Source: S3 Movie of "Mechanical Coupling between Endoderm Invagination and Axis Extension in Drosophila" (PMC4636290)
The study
The authors ask whether forces from outside the germband, the tissue that lengthens the body axis (germband extension, GBE), act on its cells. They track cell shapes in wild-type and mutant embryos and time the tissue movements of gastrulation.

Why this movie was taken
It is a wild-type example of that timing. Whole embryos were imaged by light sheet microscopy (mSPIM) at 28-30°C, one stack every 30 s; this is one lateral slice of the reconstructed volume, in a single panel. Resille-GFP and Spider-GFP label cell membranes (grey). Anterior is left, ventral is down. The large bright inner area is yolk cytoplasm. Coloured dots were added by the authors: yellow, individual ventral cells at the anterior and posterior of the germband; red, cells at the posterior end on either side of the pole cells; green, the initial position of a dorsal cell's apical surface; magenta, individual dorsal cells towards the anterior and posterior. The caption gives 10 min before to 10 min after the start of GBE. The printed text is a mirrored frame counter, not a clock. No scale bar is visible in the frames supplied.

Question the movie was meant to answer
Where and when do cells in different regions move or change shape, relative to the start of GBE?

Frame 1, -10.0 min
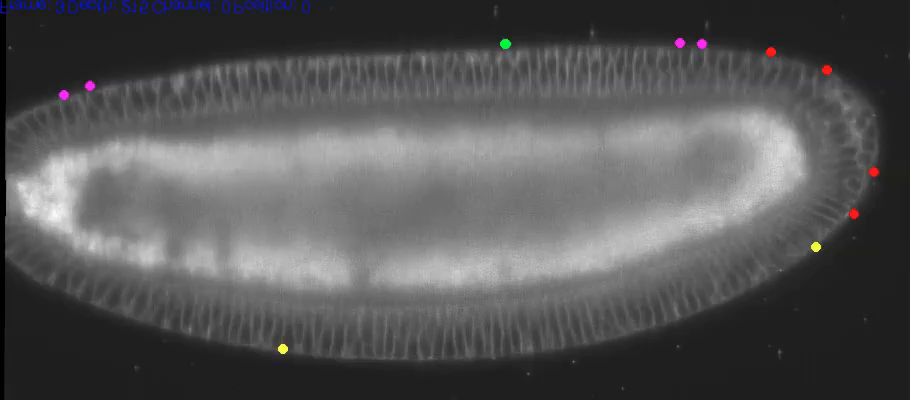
The embryo is a single columnar epithelium wrapped around yolk, at about the end of cellularisation and before any visible gastrulation movement. Resille-GFP and Spider-GFP outline tall, narrow cells along both the dorsal and ventral sides, with no fold or indentation. Their lateral membranes fade toward a dim, yolk-poor layer next to the yolk, so this slice cannot show whether every cell is fully closed basally. Rounded pole cells, the germline precursors, sit in a cluster at the posterior tip, flanked by the marked epithelial cells.

From other work, myosin II contractility next folds the ventral mesoderm inward and constricts the posterior midgut primordium beneath the pole cells, while the cephalic furrow forms between head and trunk. Germband cells then intercalate, narrowing the tissue dorsoventrally and lengthening it, so its posterior end moves around the pole and onto the dorsal side. Because the epithelium is continuous and encloses yolk inside a stiff vitelline membrane, movement in one region can pull or push on its neighbours.

The marked ventral, posterior and dorsal cells therefore test order: whether the posterior end moves or dorsal cells deform before, with or after GBE begins. Timing can suggest an external pull, but cannot measure force.

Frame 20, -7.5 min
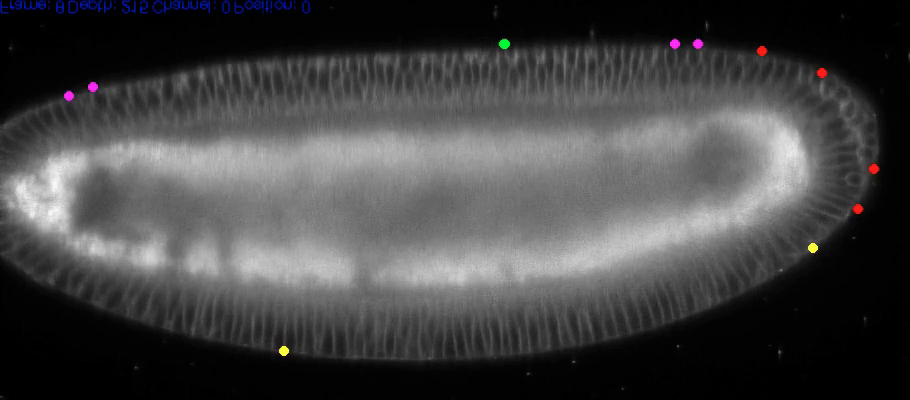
The posterior epithelium is starting to creep from the ventral side around the pole onto the dorsal side, well before GBE begins. The marked cells dorsal to the pole cells drift anteriorly while those ventral to them edge up around the pole, by about one cell width at most. The drift is gradual and in a consistent direction, and the anterior ventral cell and the yolk barely move, so a whole-embryo shift is unlikely. The marked cells flanking the pole cells keep nearly the same spacing, so this region moves together without obvious apical narrowing, and no midgut pocket has formed.

Both dorsal pairs inch toward mid-embryo, which hints at slight anteroposterior compression, though close to marking error. Ventrally, lateral membranes now seem to reach nearer the yolk, consistent with cells completing their lengthening.

Early myosin contractility in the posterior or ventral epithelium could drive this creep, but neither is visible here, and there is still no clear ventral or cephalic fold.

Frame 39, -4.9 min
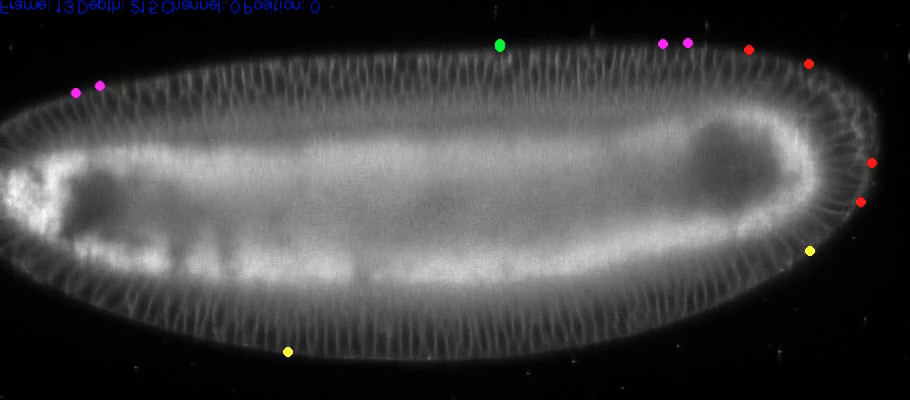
The posterior epithelium keeps sliding around the pole about 5 min before GBE, faster late in this interval, but the ventral trunk is not lengthening to push it. The marked ventral cells instead approach each other slightly, while the gap widens between the posterior ventral cell, drifting toward the trunk, and the flanking cells, moving dorsally around the pole. The epithelium between them is probably being stretched, perhaps by early ventral contraction on one side and posterior movement on the other.

Cells dorsal to the pole cells travel about twice as far as those ventral to them, so the two flanks separate slightly, giving no sign of midgut narrowing. The dorsal pairs converge on mid-embryo, strengthening the earlier hint of anteroposterior compression, now roughly 3% of the span between them.

The yolk edges nearer the posterior pole, probably displaced as cells elsewhere lengthen inward. No midgut pocket or cephalic furrow is visible, and this slice cannot exclude apical constriction in the mesoderm.

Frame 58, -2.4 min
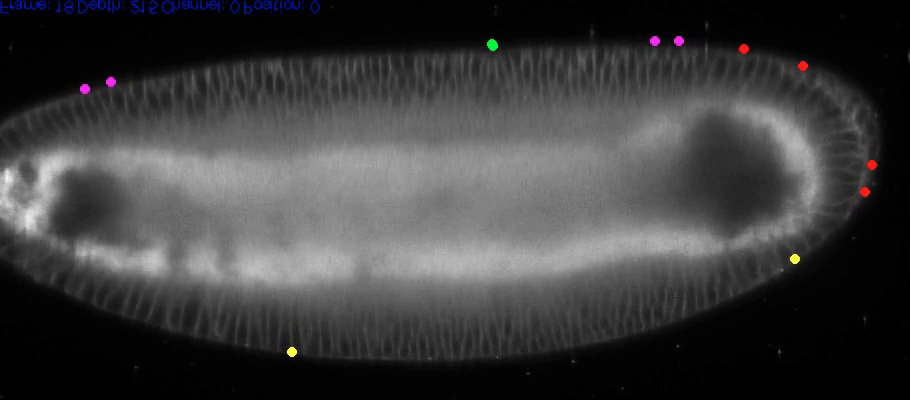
The epithelium at the posterior end now deforms unevenly, ahead of GBE, instead of sliding as one sheet. Just ventral to the pole cells, the lower marked cell moves dorsally while its neighbour stalls, so the distance between them falls steadily by about 30%. This local narrowing may be early contraction at the ventral edge of the posterior midgut primordium, or compression against it; membranes just beneath the stalled mark seem to keep sliding dorsally, so tilting cells or marking error could contribute. No pocket is visible.

The posterior ventral cell moves steadily the other way, toward the trunk. Its gap to the narrowing region grows by over a third while the marked ventral span shortens by about 4%. The epithelium between is therefore stretching before the trunk lengthens, plausibly pulled from both sides. Mesoderm contraction is not visible in this slice, although this study's wild-type ventral view shows ventral cells constricting at about this time.

Dorsally, the marked pairs converge by another 3% or so, while the pair flanking the pole cells dorsally keeps its spacing. If the mid-dorsal mark follows its cell, shortening lies mainly anterior to it, perhaps foreshadowing the cephalic furrow, though no fold is clear. The interior is also rearranging: the darker posterior core enlarges, probably as yolk cytoplasm flows.

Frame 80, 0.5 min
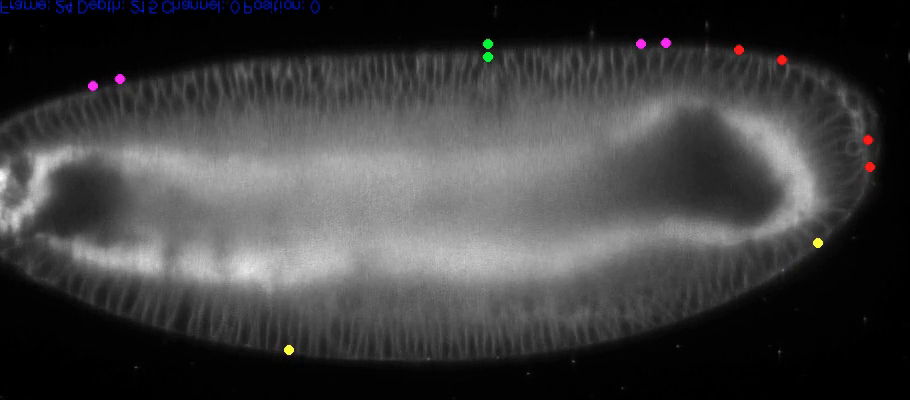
Germband extension has begun: the ventral trunk switches from shortening to lengthening, with nearly all displacement at its posterior end. The posterior ventral cell stalls until about -0.9 min, then reverses and accelerates around the pole while its anterior counterpart barely moves, lengthening the ventral span by about 6%. Intercalation probably contributes, but this slice cannot show it. The stretched gap behind this cell stops growing and shortens slightly, consistent with the germband catching up with a posterior end already on the move.

The pole cells and flanking epithelium travel dorsally together. From about -1.5 min the marked pair just dorsal to the pole cells closes by about a quarter, while the tissue immediately ahead of it lengthens by roughly a tenth and the next marked pair keeps its spacing. Such local narrowing beside stretching suggests that the midgut primordium's dorsal edge is starting to constrict, rather than simple compression ahead of it; myosin is not seen. The ventral pair stays narrowed but barely closes further.

The longer dorsal span shrinks another 4%. From about -0.9 min, the mid-dorsal apical surface sinks below its original level, perhaps through compression or a ventral pull. Posteroventrally, yolk rises above grainy, cell-like material, probably internalised mesoderm, since the ventral furrow closes at about this time in this study's ventral view. No midgut pocket is visible.

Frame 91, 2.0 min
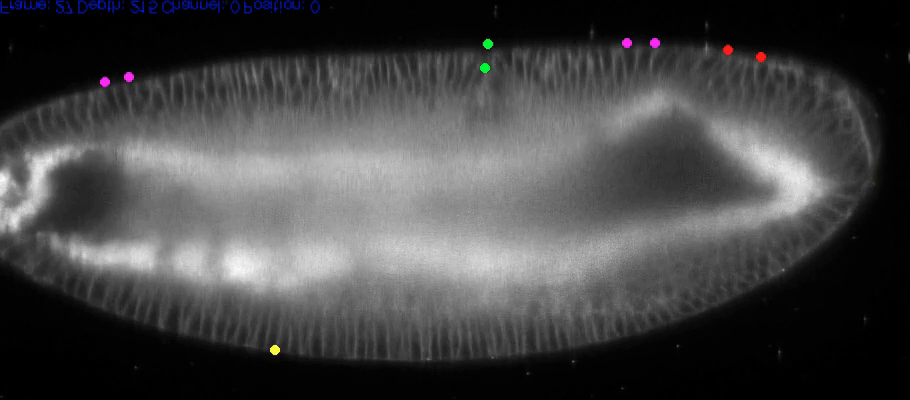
Germband extension continues, and the trunk now lengthens at both ends. By 1.7 min the ventral span has grown another 5% or so. The posterior ventral cell still moves more, rounding the pole, but its anterior counterpart now shifts toward the head. The gap to the flanking cells shrinks slightly as those cells also climb dorsally, as expected if the germband is catching up. The posterior ventral mark and the two just ventral to the pole cells are absent at 2.0 min, so tracking ends there.

Dorsally, the marked pair nearest the pole cells closes by about a quarter again, beside apices that brighten and flatten just behind it. The tissue immediately ahead keeps the length it gained and the next pair does not narrow. This confined narrowing is probably apical constriction spreading through the midgut primordium's dorsal edge, not a general squeeze ahead of it. The wider dorsal span shortens another 4%, and the marked head cells drift posteriorly by about one cell width.

The mid-dorsal apical surface has roughly doubled its depth, with a darker disturbance beneath. This is probably an incipient transverse dorsal fold, formed actively or by buckling under compression. The yolk narrows to a posterior wedge as tissue encroaches dorsally and ventrally, perhaps the midgut primordium tilting inward and internalised mesoderm. No open midgut pocket is visible.

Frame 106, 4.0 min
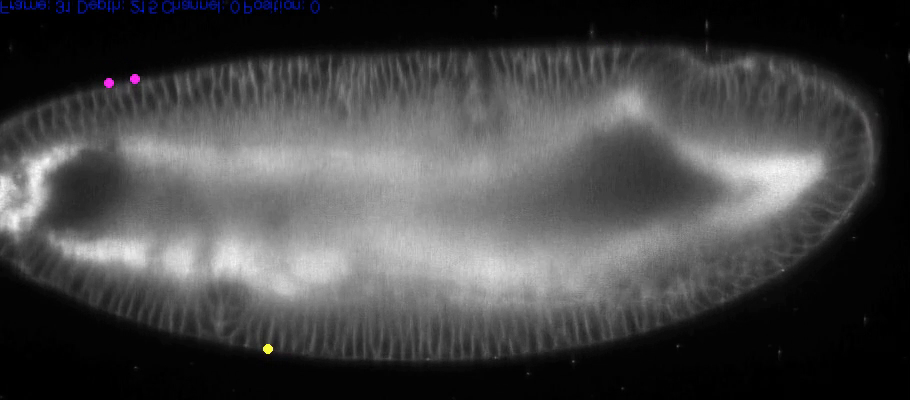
The posterior epithelium, now on the dorsal side, begins to sink inward, probably as the posterior midgut primordium invaginates, from about 2.5 min after GBE began. A step then marks its anterior edge, close to where the marked pair had narrowed, and by 4.0 min this is a shallow pocket, with tall cells beneath it and cells ahead fanned out like a rim. Apical constriction is the likely motor, but this slice does not resolve myosin. Posterior movement thus preceded a visible pocket by many minutes, whereas local narrowing at its dorsal edge preceded it by only about 4 min.

The dorsal pair ahead of the pocket shifts anteriorly until its last mark at 3.6 min, mostly after 2.7 min, without narrowing. The dorsal span shortens another 3% or so while the marked head cells nearly pause, so shortening is probably taken up between them, around the mid-dorsal fold site.

Ventrally, cells curve around a new infolding just ahead of the anterior germband cell, probably the cephalic furrow, while that cell moves about half a cell width toward it. Grainy, rounded profiles persist beneath the posteroventral epithelium, consistent with internalised mesoderm.

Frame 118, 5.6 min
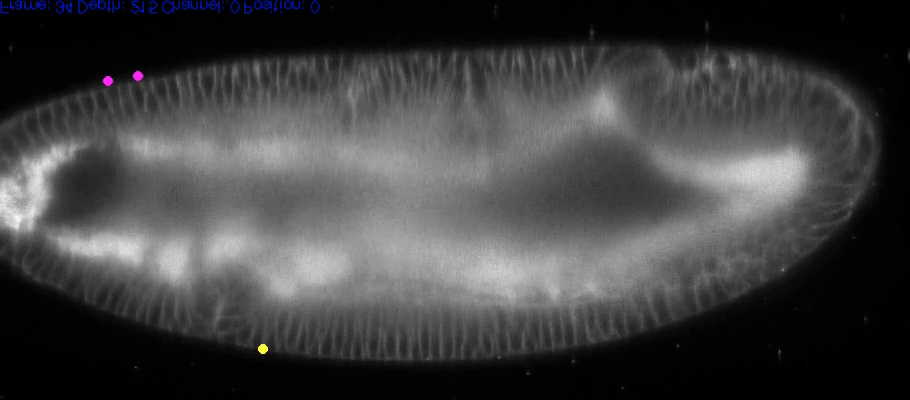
The posterior midgut primordium is deepening its pocket while being carried toward the head, so invagination and germband extension now proceed together. Its anterior edge advances steadily by just over two cell widths and becomes a steep lip, where cells curl into a rounded profile. The pocket floor roughens into bright, uneven apices, consistent with apical constriction, though myosin is not seen. The yolk beneath shifts anteriorly with the lip. Its posterior tip retreats and blunts as long, fanned cells thicken the tissue at the pole, probably germband cells rounding it.

The anterior germband cell moves only about half a cell width headward, so motion remains concentrated posteriorly. Beside it, cells converge more deeply at the probable cephalic furrow and indent the yolk.

Dorsally, disturbed membranes at two separate sites sharpen, suggesting incipient transverse folds, perhaps helped by compression ahead of the lip; the anterior one could instead be the dorsal end of the cephalic furrow. The anterior dorsal pair separates by up to 20%, near marking error, so compression apparently does not extend uniformly into the head.

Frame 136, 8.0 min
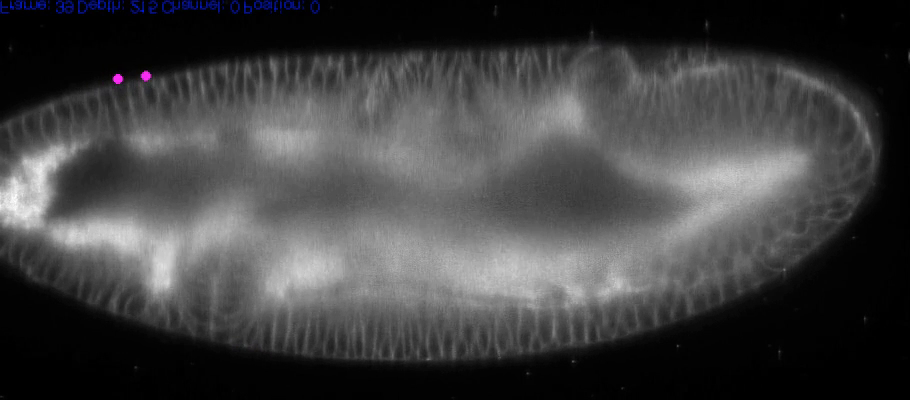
The embryo is now squeezing its dorsal side from both ends. The midgut lip advances headward by roughly three more cell widths at a nearly steady pace. The marked head cells, nearly still at first in this interval, shift posteriorly by up to one cell width after about 7 min, and the anterior dorsal fold site moves the same way. The tissue between the two dorsal fold sites shortens by about a fifth. Because the posterior pole stays put, this is not whole-embryo drift. The probable cause is ventral tissue moving headward and driving a return flow over the top of the head, though a pull from the dorsal folds could also contribute.

In the pocket, the rough apices smooth into a longer, brighter floor over elongated cells, consistent with coordinated apical constriction. Posteroventral tissue thickens, sharpening the yolk's blunt tip again.

Ventrally, cells at the probable cephalic furrow curl more symmetrically around a central seam and bulge further inward. Yolk fills a narrow column toward the shorter, fanned cells just anterior. The anterior germband cell barely moves before its track ends at 6.4 min, so its later movement is unknown.

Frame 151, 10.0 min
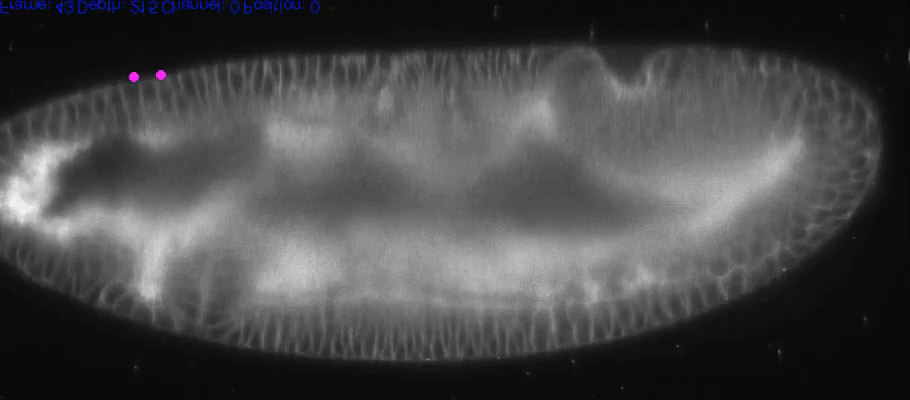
The posterior midgut primordium closes into a narrow, steep-walled pocket while germband cells replace it at the posterior pole. From about 9 min, its long bright apical floor concentrates into a notch, and rounded cells occupy the surface behind it. Apical constriction and the advancing germband probably both contribute. The lip still moves about two cell widths headward.

The marked head cells shift posteriorly by slightly more than one cell width at nearly unchanged spacing, so they are carried along rather than deformed. The anterior dorsal fold site moves with them, without clearly deepening, while the posterior site drifts headward. Dorsal tissue between them shortens by roughly a quarter, so compression stays concentrated there. Ventrally, the probable cephalic furrow and its yolk column move about one cell width headward, supporting a return flow around the head. Just ahead of the column, surface cells round up and the ventral head tissue bulges into the yolk, perhaps early head mitoses or another infolding.

Across the movie, posterior movement, posteroventral stretching and a first posterior shift of the head precede GBE. Narrowing at the future pocket's dorsal edge begins just before onset, the visible pocket follows it, and head displacement resumes late. This order fits a posterior pull but does not prove it.

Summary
The blastoderm epithelium is one continuous sheet around yolk, so movement in one region strains its neighbours. From -10 to about -1 min, posterior cells crept around the pole onto the dorsal side. Posteroventral epithelium stretched, the marked ventral trunk shortened by several percent, and dorsal cells, including those of the head, converged on mid-embryo. From about -1.5 min the marked pair just dorsal to the pole cells began to close, nearly halving its spacing by 2.0 min while the tissue just ahead lengthened, probably as the midgut primordium's edge constricted. At about -0.9 min the posterior ventral cell reversed and the trunk lengthened, at first mainly at its posterior end, as GBE began. A mid-dorsal surface sank from then on. The posterior midgut primordium showed a step by 2.5 min, a shallow pocket by 4 min, a steep, advancing lip by 5.6 min and a narrow notch by 10 min, probably through apical constriction. A ventral infolding, probably the cephalic furrow, appeared by 4 min and deepened. Head cells moved posteriorly until about 2 min, nearly paused, then resumed after about 7 min.

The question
The movie answers the timing partly. Comparing -10.0 with -4.9 min, posterior cells move dorsally and posteroventral epithelium stretches (the gap between marks grows by roughly 40%) before GBE; dorsal and head cells also shift early. Local narrowing at the future pocket's dorsal edge starts just before GBE and continues at 0.5 and 2.0 min, when trunk lengthening is clear. Mid-dorsal sinking starts at about GBE onset and is obvious at 2.0 min, and the open midgut pocket follows (2.5 to 10.0 min). So posterior movement precedes both trunk extension and a visible pocket, while probable constriction begins close to GBE onset. This order fits an external pull; other work attributes stretching of germband cells to a pull from the invaginating posterior endoderm (PMC11081494). The movie does not show force, intercalation, myosin or mesoderm invagination directly. Several marks end by 2 to 6 min, and this is one embryo in one slice.

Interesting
1. Head cells move posteriorly in two phases separated by a near pause. The first might reflect ventral contraction or early furrowing, the second return flow from GBE. Fairly sure of the movement, unsure of causes. Test: track several embryos, including *twist snail*, *eve* and *torso* mutants.

2. Two dorsal sites deform, at about 40% and 50 to 55% of body length from the head. The anterior one may be the cephalic furrow's dorsal end rather than a transverse fold. The sites are clear; their identity is uncertain. Test: follow each around the 3D volume with an Even-skipped reporter. To separate active folding from buckling, image Bazooka and junction position, and ablate tissue between fold and lip.

3. A peak of yolk stays beneath the midgut lip as it advances (2.0, 5.6, 10.0 min). Basal tissue may drag yolk, or yolk flow may help carry tissue. Moderately sure of the coupling, not its direction. Test: measure yolk and cell velocities together in wild type and in *torso* mutants, which lack midgut invagination.

